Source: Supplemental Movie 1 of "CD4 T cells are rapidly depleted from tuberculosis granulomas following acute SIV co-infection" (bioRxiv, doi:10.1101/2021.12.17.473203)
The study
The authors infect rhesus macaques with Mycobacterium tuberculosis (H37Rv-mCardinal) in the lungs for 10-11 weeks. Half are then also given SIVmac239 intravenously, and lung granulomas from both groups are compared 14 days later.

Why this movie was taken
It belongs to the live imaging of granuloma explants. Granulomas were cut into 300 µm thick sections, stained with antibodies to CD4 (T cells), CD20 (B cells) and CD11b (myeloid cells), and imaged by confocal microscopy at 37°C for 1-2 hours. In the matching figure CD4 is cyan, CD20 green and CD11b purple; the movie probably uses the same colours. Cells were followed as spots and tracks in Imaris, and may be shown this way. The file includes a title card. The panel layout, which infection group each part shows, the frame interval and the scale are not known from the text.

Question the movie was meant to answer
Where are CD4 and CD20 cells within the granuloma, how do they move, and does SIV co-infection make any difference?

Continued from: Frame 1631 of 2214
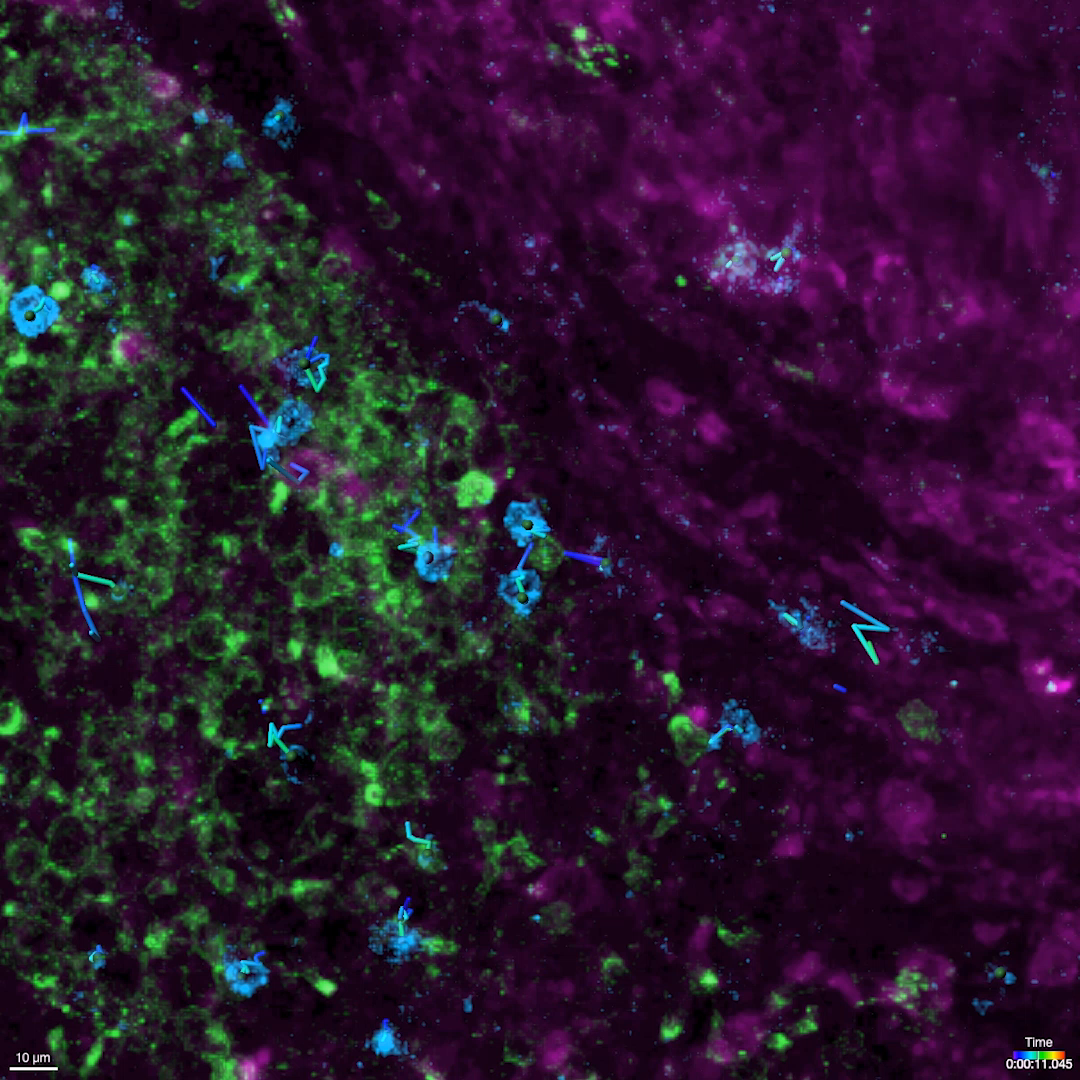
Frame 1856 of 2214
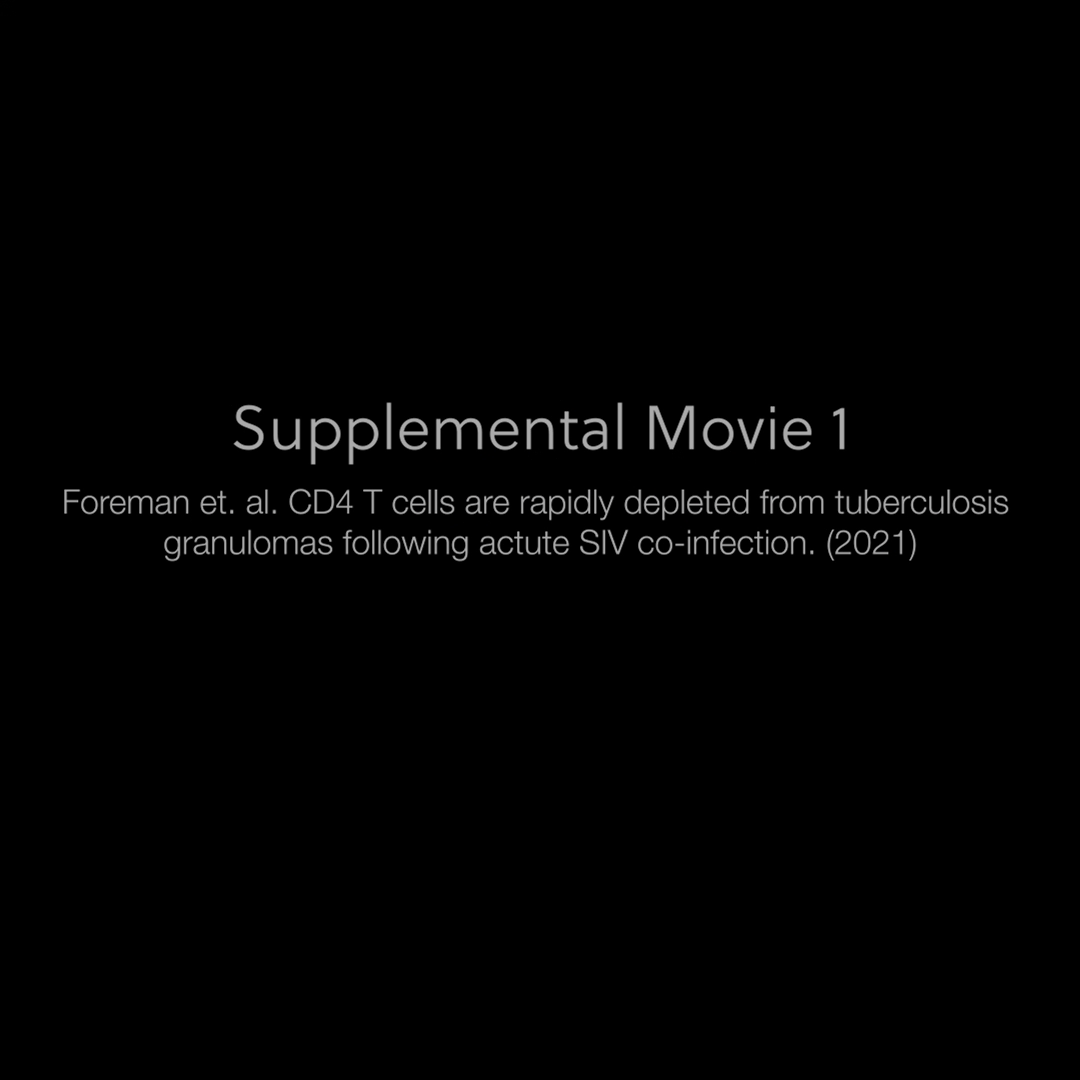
CD4 cells in the SIV co-infected granuloma kept crawling until recording stopped, after which their tissue was frozen, overlaid with whole paths and replaced by the title card. The clearest late mover came into view from outside it and advanced about 15 µm among the GrALT B cells, its broad front and speckled rear fitting amoeboid crawling. Its last roughly 10 µm took about four images, near 3 µm per image, an ordinary T-cell speed if images are a minute or so apart. A bright CD4 cell nearby, which appeared partway through, then kept within about 5 µm, so arrest and travel coexist under SIV as without it.

Some GrALT paths reach 15-20 µm. No convincing path crosses the streaked band, and the speckled CD4 patch never moved, which favours macrophage or debris.

This recording ends at image 22, whereas the SIV-free one reached 59, so its shorter paths do not show slower cells, and the true interval between images is given for neither. The difference best supported is fewer CD4 cells beside preserved B cells, which fits depletion, although no death was seen.

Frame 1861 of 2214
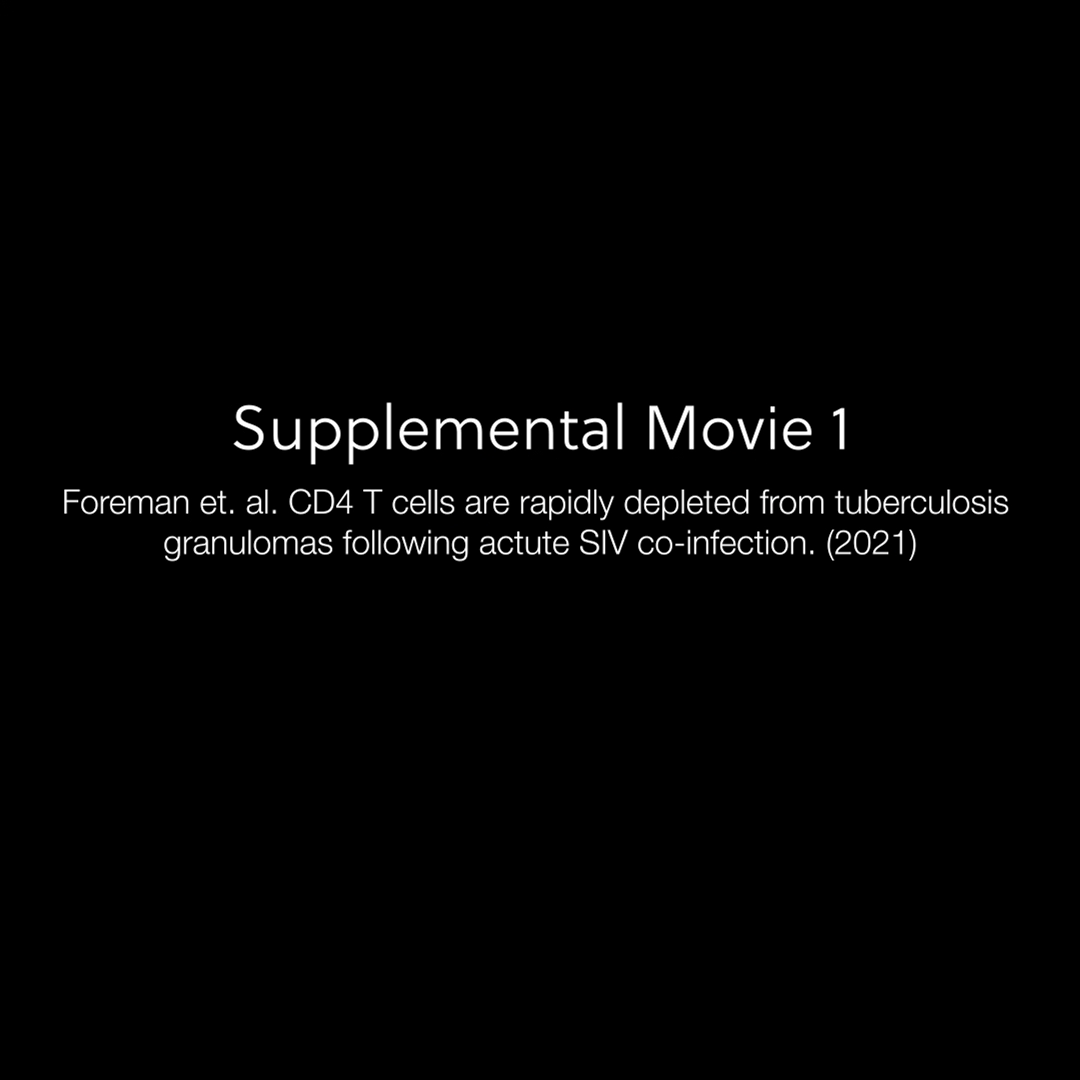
No granuloma tissue is in view, only the authors' title card, so the cells give no new evidence about position, movement or survival.

The card's word "rapidly" probably refers to the 14 days between SIV infection and sampling, a period that neither recording covers. Each explant was filmed for at most an hour or two, after any loss had already happened. The movie therefore shows the outcome, few CD4 cells beside preserved CD20 B cells, and the behaviour of those that remain, but not the process of removal. Direct viral killing, death of uninfected bystander cells and reduced recruitment from blood could all leave this picture. In acute SIV and HIV infection generally, CD4 loss exceeds the number of infected cells, so bystander death is likely to matter; reports on SIV and lung CD4 cells range from near-complete loss in lavage by three weeks to maintenance (PMC8336601).

One section per group shows scarcity that fits depletion but cannot establish its cause.

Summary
The macaque granuloma surrounds its myeloid core with a cuff where CD4 T cells can meet macrophages, and B cells gather beside it in lymphoid tissue (GrALT). T cells must crawl to infected macrophages to recognise antigen and deliver help. Without SIV (frames 151-1036), CD4 cells crowd the cuff, mix with GrALT B cells and are nearly absent from the core. Over clock units 0-59, which appear to count images, many stay within about one cell diameter, while others travel 30-40 µm in no shared direction, which fits local searching with stops. One CD4 cell holds against a B cell for about 34 images before moving off.

With SIV (frames 1146-1856), CD20 B cells still fill the GrALT, but CD4 cells are scarce, including in the cuff. Over units 0-22 the remaining ones still crawl, some 15-20 µm, mostly within the GrALT or at its edge. SIV uses CD4 for entry, so selective scarcity fits depletion, but the loss itself, during the 14 days before imaging, was not filmed.

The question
The movie answers partly. Location is clear: CD4 cells occupy cuff and GrALT without SIV (151, 461, 706), but are sparse with SIV, while CD20 cells stay clustered in GrALT (1151, 1446, 1506). Automated counts find about 540 CD4 objects in the wide SIV-free view and about 40 in the slightly smaller SIV one. The tracked close views are almost equal in size (216 and 225 µm wide) and start with about 63 and 17, although the first shows cuff and the second mainly GrALT.

Movement is shown but not compared fairly. Both groups have paused and crawling CD4 cells (976-1036, 1631-1856), but the recordings differ in length and region, and no true image interval is given. B cells shift in both, with few followable. One section per group cannot establish an SIV effect on motility.

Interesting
1. CD4 scarcity under SIV is uneven: roughly threefold in CD20-rich tissue, but more than tenfold elsewhere. Survivors in the GrALT could be naive cells, which held in mesenteric nodes at day 14 of SIV (PMC7746526), or be sheltered there or unable to leave. Low CCR5 on follicular helper cells is a weaker explanation, because these cells still become infected (PMC5399036). Confidence is moderate for the pattern in these two sections, low for its cause. CD45RA, CCR5, CXCR5, PD-1 and SIV RNA staining across many granulomas would test this.

2. A CD11b-poor streaked band separates GrALT from myeloid tissue in the SIV section, and no convincing CD4 track crosses it. It could be collagen that hinders entry, but few cells were available to cross. Confidence is low. Collagen imaging (second harmonic), longer tracking and mild collagenase treatment of SIV-free explants would help.

3. In the SIV-free cuff, a CD4 cell stays pressed against a stationary B cell for more than half of the recording, leaves briefly, returns, then disappears (706-976). It could be giving antigen-specific help outside the GrALT, or be held by adhesion or crowding. Confidence is high for the closeness, low for help. Calcium reporters, CD40L or MHC class II blockade, and imaging through depth would distinguish these.

